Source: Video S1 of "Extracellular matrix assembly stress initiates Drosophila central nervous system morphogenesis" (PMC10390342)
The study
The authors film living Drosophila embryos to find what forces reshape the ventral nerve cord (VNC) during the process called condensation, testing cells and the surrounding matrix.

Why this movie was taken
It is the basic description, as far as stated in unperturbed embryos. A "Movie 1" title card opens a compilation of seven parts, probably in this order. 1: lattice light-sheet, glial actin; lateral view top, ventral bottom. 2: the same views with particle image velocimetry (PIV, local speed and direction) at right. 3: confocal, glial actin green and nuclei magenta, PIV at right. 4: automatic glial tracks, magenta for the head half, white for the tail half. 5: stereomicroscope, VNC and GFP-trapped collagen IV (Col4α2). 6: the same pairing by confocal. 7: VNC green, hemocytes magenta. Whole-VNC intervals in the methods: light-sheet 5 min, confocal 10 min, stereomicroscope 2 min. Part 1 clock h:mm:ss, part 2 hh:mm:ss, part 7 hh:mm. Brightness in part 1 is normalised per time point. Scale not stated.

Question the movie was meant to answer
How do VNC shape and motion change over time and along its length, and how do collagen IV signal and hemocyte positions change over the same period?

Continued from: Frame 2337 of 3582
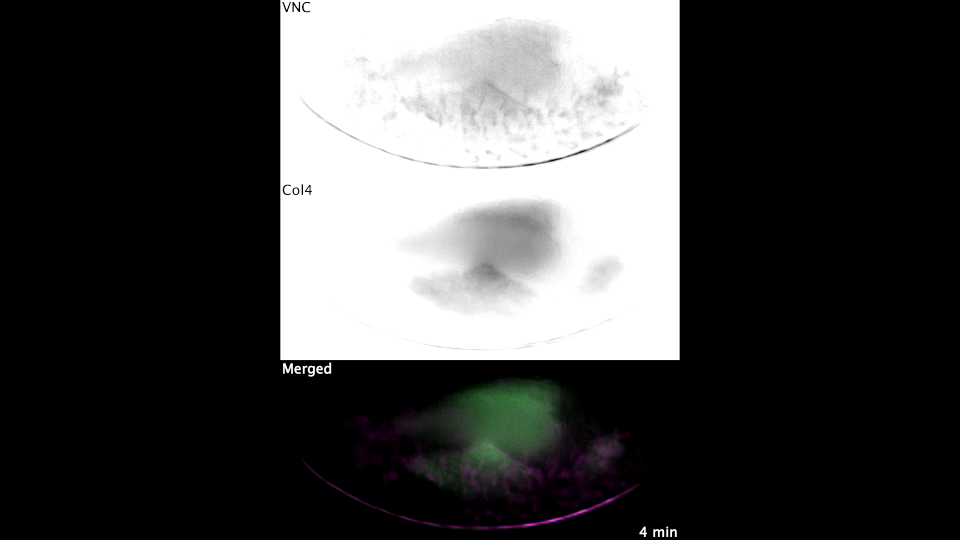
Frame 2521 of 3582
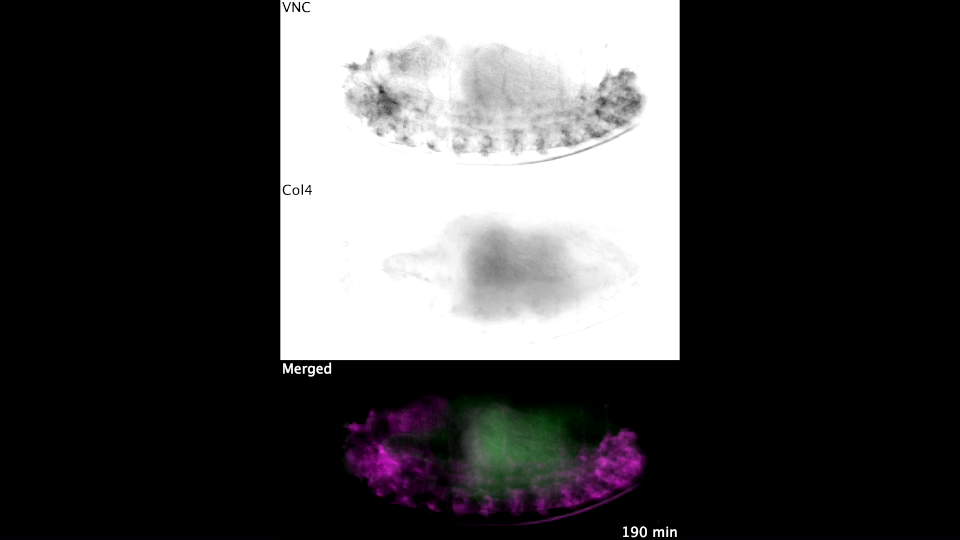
The embryo is remodelling its gut while a weak collagen IV signal begins to emerge. The two interior masses and the gap between them merge into one blunt block by about 100 min, as expected when the midgut encloses the yolk, so most of the Col4α2-channel signal still probably comes from yolk. By 130 min faint signal surrounds the block, and by 160–190 min it traces outlines reaching toward both ends. These are probably young basement membranes and collagen-producing cells, but they do not resolve a sheath around the cord.

The VNC marker strengthens steadily, especially in the probable head and at the opposite end, and in upright segmental clusters along the ventral side. Their spacing barely changes, and no retreating tail tip is visible. Either fast condensation has not begun, or these clusters belong to the body wall. If the cord is indeed still long, collagen begins rising before its main retreat, compatible with a role in transmitting tension but not proof of one.

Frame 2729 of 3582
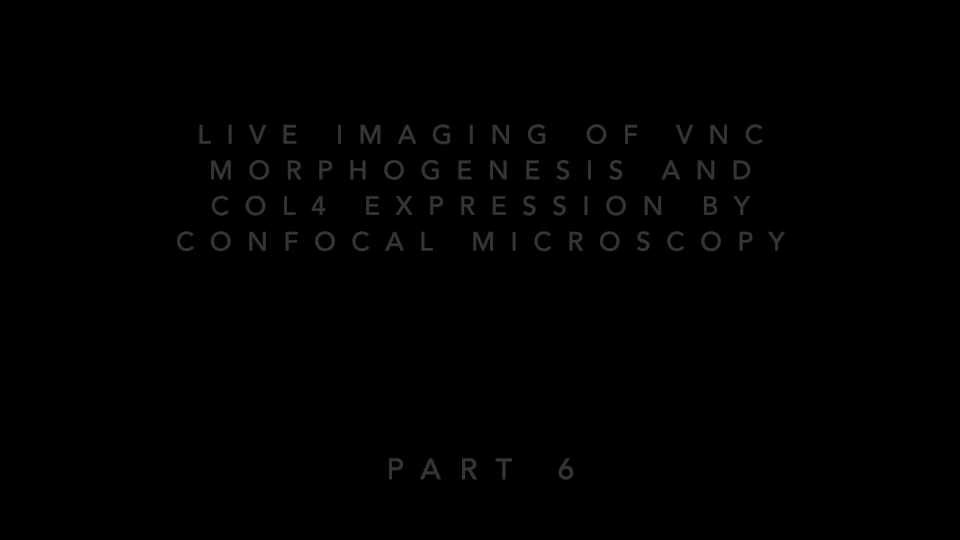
The cord retreats while collagen IV builds up across the embryo. At 190 and 226 min the labelled tissue still curls up at the tail; by 262 and 292 min it lies along the ventral arch, and by 328 and 364 min its dense end has moved clearly headward, leaving drawn-out nerve strands behind it. This settles my last uncertainty: the cord was still long at 190 min, so detectable collagen IV precedes the main retreat and keeps rising through it. That fits a matrix that helps transmit tension, although correlation cannot exclude later stiffening.

Collagen IV outlines a loop near the head, probably foregut, as well as the body edge. Its repeated ventral arches overlap the cord, but their roughly segment-wide spacing suggests body wall rather than the compacted cord, so a cord sheath remains unresolved. Meanwhile constrictions divide the midgut, reshaping its probable yolk signal. The recording has now given way to the confocal title, which should resolve the matrix better.

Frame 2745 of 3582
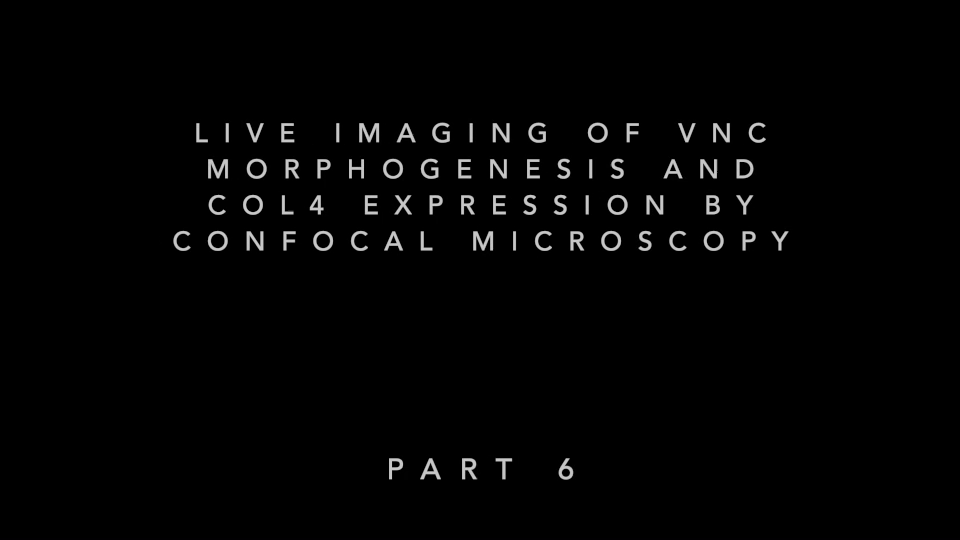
The nerve cord is out of view while only the title for the confocal recording is shown, so condensation and collagen IV cannot be followed here, and the order suggested by the last recording, detectable collagen before the main retreat, is neither supported nor weakened.

Confocal sectioning should separate the cord's own matrix from yolk and body wall. Collagen IV in a basement membrane should form a thin, continuous line at the cord surface, whereas collagen still inside hemocytes should appear as bright, separate, moving bodies. From other work, matrix also lines the dorsoventral channels through the cord, so collagen there could mechanically link its two faces.

A brighter sheath would not by itself prove new deposition: as the cord shortens, existing collagen could be crowded into a smaller surface. A rise while cord length holds steady, as in the pause, would point more clearly to added matrix, although GFP maturation could contribute.

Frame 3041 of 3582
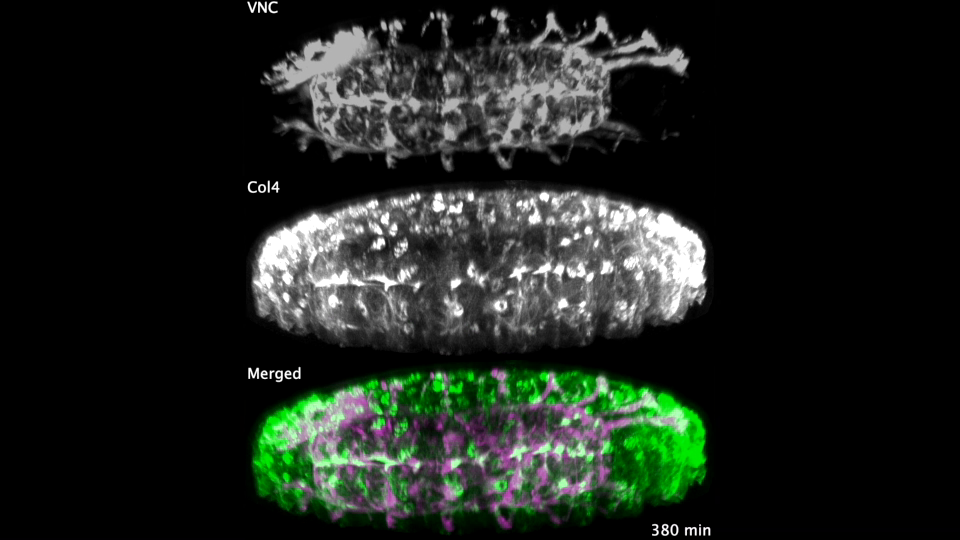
The nerve cord shortens by about a quarter between 80 and 380 min, seen here from below, after barely moving in the first hour. About two-thirds of that loss comes by 180 min; retreat then slows sharply, and no separate second phase shows. Its tail moves two to three times as far as its head end, trailing drawn-out nerves.

The Col4α2 signal has two parts. Rounded cells, probably hemocytes, lie along the midline and flanks and later scatter. A thin midline band, forked around the head end of the cord by 50 min and touching its tail margin by 110 min, remains after many cells have left. Its bright points move headward in step with nearby glia, so it is probably matrix fixed to the cord surface and its channels, as described when hemocytes line the midline (PMC5714436). Collagen is therefore on the cord before its main retreat and could transmit tension.

A fibrous haze also rises nearly fourfold between 80 and 180 min and nearly fourfold again by 380 min, consistent with secretion into basement membranes. It extends well beyond the cord, so crowding alone cannot explain it, though body wall contributes. This later matrix could stiffen the cord. A continuous sheath over the whole surface is not resolved.

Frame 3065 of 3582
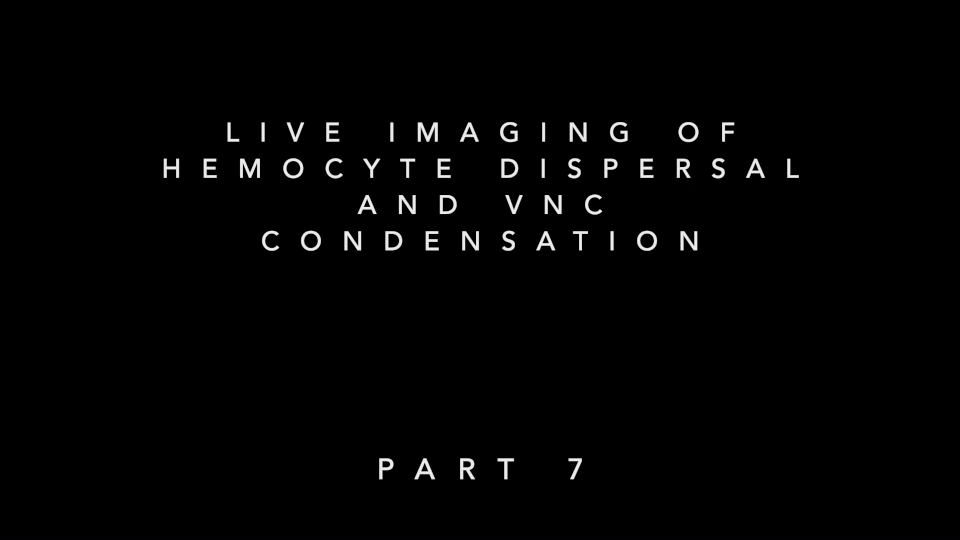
The nerve cord and hemocytes are both out of view, since only the title for the last recording is shown, so nothing new can be said about condensation or matrix build-up.

Labelling hemocytes directly should test my guess that the rounded collagen-bearing cells were these macrophages, if their marked positions also run from a midline row and flank rows to a scatter between them. It should also help with the late midline spots: hemocytes would carry the marker and move independently, whereas channel matrix would not.

From other work, hemocytes start in the head, enter along the ventral midline from both ends, and then spread sideways between cord and epidermis. If they already cover the cord before its fast retreat, they are placed to supply matrix in time; if they spread only afterwards, a later stiffening role becomes likelier. Position alone, however, does not show when they secrete collagen.

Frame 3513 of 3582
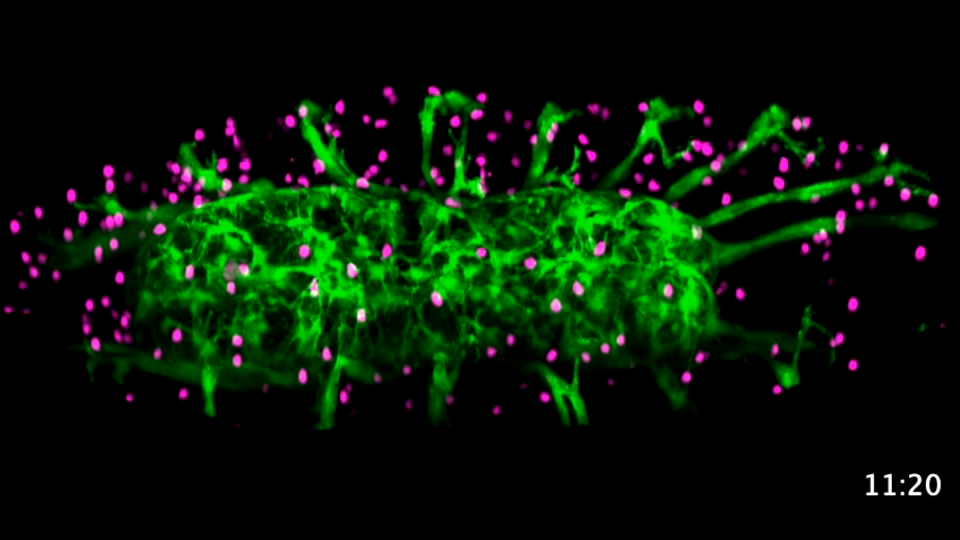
Hemocytes cover the cord before its main visible retreat. At 1:30 one stream extends tailward from the head along the ventral midline while a smaller group lies at the tail end, with a gap between them. By 4:00 they form a continuous midline row and flank rows, while the cord still reaches the field edge. They then leave the midline, the tail half first, and by 9:00 are scattered over the cord and among its nerves.

The cord loses about a sixth or more of its visible length between 4:00 and 6:20, then shortens more slowly, by roughly 4% per hour, its tail still retreating at 11:20. Its nerves slant and stretch toward comparatively fixed outer ends. Hemocytes remain in the vacated space, so many are not simply carried with the cord.

The row pattern supports calling the rounded collagen-bearing cells hemocytes. They are placed early enough to supply matrix for transmitting tension, though position does not show secretion. With no midline row left, the late collagen spots there were more probably channel matrix, although the clocks are not aligned.

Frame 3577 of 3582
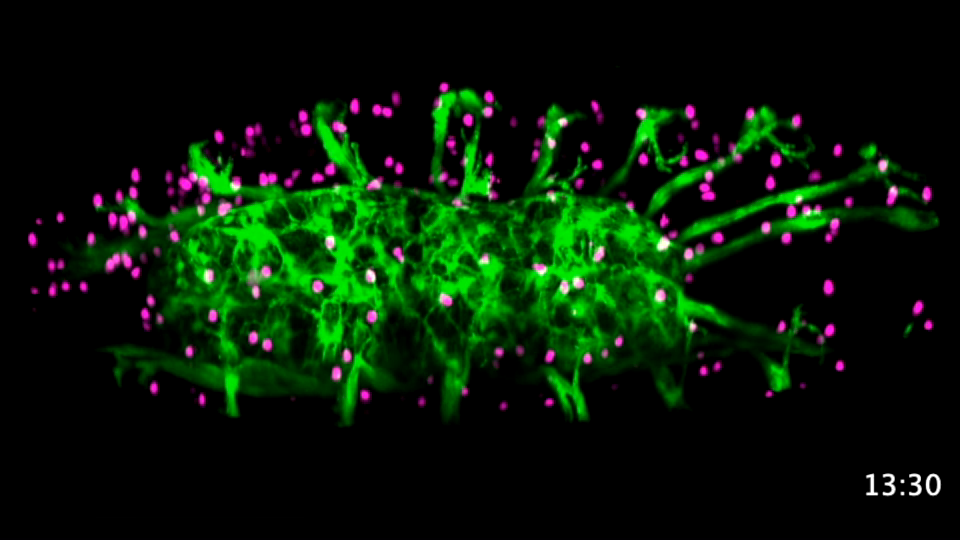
The cord is still shortening, losing roughly 10% of its length between 11:20 and 13:30, a little more slowly per hour than in the earlier fast phase but with no sign of tapering off. The head end now contributes about as much as the tail: glia at both ends move inward by similar distances and those in the middle hardly move. The outer ends of the nerves also creep inward, tailward in the head half and headward in the tail half, by a third to a half as far as the cord. The nerves therefore stretch less than the cord's movement alone suggests, and their outer tissue may be pulled along or the body wall may be shortening too.

Hemocytes remain scattered, with no midline row re-forming. Over the cord, those that can be followed now move the same way as the glia beside them, but on average only about half as far, and only about half keep their place closely. Earlier, hemocyte movement did not follow the glia. Some have probably settled on the cord surface while others still wander, and they could still add matrix, though secretion is not visible here. Condensation thus continues well after hemocyte dispersal, and no endpoint is shown.

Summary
The Drosophila nerve cord shortens as its tail half is drawn headward and its glia pack together; attached tail nerves stretch behind it. In the light-sheet cord (velocimetry clock), glial flow near the tail exceeds about 17 µm per hour from about 1:10 to 2:45, almost stops by 4:50 and resumes at about 5 µm per hour by 7:15. The confocal control loses about 45% of its outlined length over 580 min, just over half of it by 190 min. Shortening drops to about a quarter of its first rate at 200–290 min, then quickens mildly; after 360 min head and tail ends close in equally. Tracks, probably from this same recording, show neighbouring glia carried together.

Hemocytes form midline and flank rows by 4:00 in their recording and are scattered by 9:00, while the cord still shortens at 13:30. In the confocal collagen recording, Col4α2 lies in rounded cells, probably hemocytes, and also in a thin midline band that moves with the cord and is present before its main retreat; a fibrous haze builds up during and after it. Contractile glia and neurons probably supply the pull (supported by other work, PMC9905486), with matrix transmitting or resisting it, but no force was measured here.

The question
Partly answered. Shape and motion are clear: shortening is led by the tail half, fast first, then nearly paused, then slower and shared by both ends (frames 1369, 1785, 2209 and 3577). No clear pause shows in the collagen or hemocyte recordings. Hemocyte positions are also clear: rows before the main visible retreat, then scatter (3513). Collagen IV rises over the same period, detectably before main tail retreat under the stereomicroscope (2521, 2729), and by confocal it is on the cord midline before retreat and spreads as fibrous haze later (3041). Yolk, body wall and saturated cells blur its amount, no continuous sheath over the cord is resolved, and the clocks are not aligned. Cause remains untested.

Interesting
1. During the pause, tail glia point tailward while the head end points headward (frame 1369). Drift alone would not separate the ends, so elastic recoil from stretched nerves or matrix is possible. Confidence is low: one cord, and a shift of 2 µm or less. Laser-cutting tail nerves before the pause should reduce nerve-driven recoil.

2. Tail nerves lengthen as the cord retreats (3513), although late on their outer ends also creep inward, a third to a half as far as the cord (3577), and glial nuclei come to line them (1785). That they load the cord, pull on the body wall or help draw glia outward is a guess. Cutting nerves on one side and measuring cord recoil would test load; tracking glia relative to nerve landmarks would separate migration from stretching.

3. Hemocytes first stay behind as the cord retreats, but later those over the cord drift with nearby glia, about half as far on average (3577). Some may attach to newly built matrix. Confidence is moderate for the partial shared movement, low for the cause. Hemocyte tracking relative to glia, in controls and with hemocyte integrin or collagen IV reduced, would test it.

